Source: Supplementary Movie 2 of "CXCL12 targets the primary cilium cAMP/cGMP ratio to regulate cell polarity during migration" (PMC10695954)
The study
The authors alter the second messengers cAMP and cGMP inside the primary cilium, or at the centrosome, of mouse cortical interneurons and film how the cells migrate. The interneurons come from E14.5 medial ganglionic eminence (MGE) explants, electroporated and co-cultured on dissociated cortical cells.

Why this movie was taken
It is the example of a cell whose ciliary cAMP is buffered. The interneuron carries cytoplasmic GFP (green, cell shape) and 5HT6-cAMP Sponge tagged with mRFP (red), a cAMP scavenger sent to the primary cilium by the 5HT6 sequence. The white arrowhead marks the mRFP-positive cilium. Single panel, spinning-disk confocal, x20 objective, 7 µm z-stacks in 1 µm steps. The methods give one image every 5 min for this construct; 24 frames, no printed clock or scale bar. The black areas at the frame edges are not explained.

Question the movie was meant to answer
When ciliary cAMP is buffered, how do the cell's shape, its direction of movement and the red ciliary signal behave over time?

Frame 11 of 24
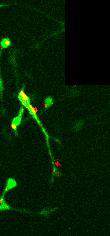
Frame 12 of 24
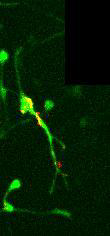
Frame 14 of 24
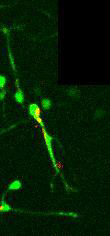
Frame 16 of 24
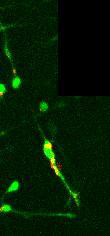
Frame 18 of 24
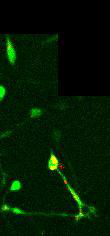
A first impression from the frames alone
A soma-length mRFP streak lies outside the GFP outline one frame before the largest nuclear jump. Seen: in frame 15 the arrowed ciliary signal is a thin curved streak running beside the process, outside its GFP. It is not far short of the soma in length. By frame 16 it is gone and the soma has made its longest step of the movie. Frame 14 already shows a small mRFP dot beside the process. Earlier arrowed signals (frames 7 and 9) are compact spots. Known from the background notes: MGE neuron cilia are much shorter, and cilia can emerge before nucleokinesis. Inference: the construct may lengthen the cilium, the cilium may be pulled into a tether or shed, or the spot may have moved while the z-stack was acquired. It is one event, so a link between streak length and jump size is only a hypothesis.

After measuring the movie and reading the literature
A long red thread precedes one nuclear jump
In one frame of one cell a thin red thread, probably its primary cilium or a strand of its membrane, bows out beside the migrating neuron just before the nucleus makes its biggest leap, but similarly long red structures in the paper's other movie were not followed by comparable leaps.

What cannot be tested comes first: this movie has no axonemal or centrosome marker, no fast imaging, and no 5HT6-only control movie. Ciliary identity and the cause of the thread's length are therefore inferred. The proposed link to jump size was tested and is not supported.

A migrating interneuron moves in two strokes: the centrosome and its cilium advance into a swelling, then the nucleus jumps towards it. In frame 15 (1 frame of 24, 1 cell) a thin curved mRFP thread lies beside the swelling, above background and separated from the process by dark pixels. The detector found only two red objects far from cells in the whole movie, one of them plain debris. The thread is 10-14 px long depending on threshold; the soma in that frame is 18.5 px. Both its ends reach the process, so it looks like a bowed loop. The next soma step, 32.9 px, is the largest of 23 and is not drift.

Three parts of the first reading fail or weaken. Frames 9 and 13 already have red-only objects of 13.8 and 15.7 px. Elongated red remains in frame 16. Green is not demonstrably absent, because colour is stored in 2-px blocks.

Supplementary Movie 1, a cGMP sponge on the same 5HT6 carrier, is a comparison and not a control. Red structures of 12 px or more lie near the cell in 14 of 55 frames and in 0 of 589 background windows; stricter thresholds give 7 or 6 frames. These include red lying along the process, and pixel size may differ. Length does not predict the next step at any of four thresholds (rho -0.05 to -0.22, p at least 0.12). None of the five longest (14.2 px or more) precedes a step above 5.0 px. The main movie alone leans towards a link (rho 0.41, p 0.055), and less so without frame 15 (p 0.14).

The simplest account is a 5HT6-labelled cilium, or membrane linked to it, extended before nucleokinesis. The authors describe a cilium that changes length and moves laterally, and note lengthening by 5HT6. Emergence before nucleokinesis and 5-HT6-driven elongation are already published. Against it, fixed cilia are about 2 µm and the live stills examined show no such loop, so a non-ciliary strand or motion blur remains possible. Shedding or tethering has no positive evidence.

What is left as new is one bowed loop in one cell. Fast imaging with Arl13b and a centrosome marker, in sponge, 5HT6-only and Gs-dead 5HT6 cells, would settle it.

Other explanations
1. Non-ciliary mRFP-labelled membrane protrusion or side-branch loop (about 23%). For: both ends attached; red also fills parts of soma and process, so label is not purely ciliary. Against: red exceeds green there; authors arrow it.
2. Motion during the 7-slice stack or between channels smearing a short cilium (about 11%). For: the cell is about to move fast, and the sampling hides it. Against: soma and process are sharp in both channels and the streak curves away from the process. Cannot be tested in a projected movie.
3. Shedding or a pulled tether (about 4%). For: loop gone next frame; dot beside process in frame 14. Against: no detached remnant attributable to it was identified in frames 16-17; the 6-px far object in frame 17 is at (11,62), remote from the cell.
4. Codec or debris artefact (about 2%). Against: well above background; the static debris is elsewhere, near (59,164).
Separate claim, streak length determines jump size: not supported.

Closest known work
Nearest: PMC9658458 (review, opened). It reports Matsumoto et al.: cilium cyclically emerges before nucleokinesis as the swelling forms; and Higginbotham et al.: extremely dynamic interneuron cilia. Same timing; differs in EM lengths of about 0.5-0.7 µm and no soma-scale thread in passages read. The primary papers were not opened.
PMC10695954 (source, opened in passages): same dynamic cilium and 5HT6 lengthening; this streak not described.
PMC5607612 (opened in passages): 5-HT6 overexpression elongates and branches neuronal cilia, including inhibitory neurons; non-migrating hippocampal cells.
PMC4522564 (opened in passages): short primary cilium on MGE cells, centrosome-then-nucleus movement; no 5HT6, no live cilium length.
Abstract only: PMC6219037 (cilium tip excision), PMC12309678 (ciliary cAMP/PKA in saltatory migration).
Left as new: one unexplained bowed loop in one frame of one cell.

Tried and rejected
Drift, repeated frames, debris or background noise as cause of streak or jump: rejected. Streak length being unique: rejected (frames 9 and 13; Movie 1). Length predicting next step: no significant relation in either movie; frames are autocorrelated and one cell per movie. My earlier 13 of 38 Movie 1 count was hand-picked and is replaced by the automatic count with a background null. Fig 1H as scale: rejected, another field. Side note, weaker than first thought: arrows in frames 23-24 point at or next to a red speck present throughout near (58-62,161-170). But red there grows to 35 px in frame 24 (12-20 px in frames 18 and 20; 8 in 23), so a cilium overlapping the debris cannot be excluded.

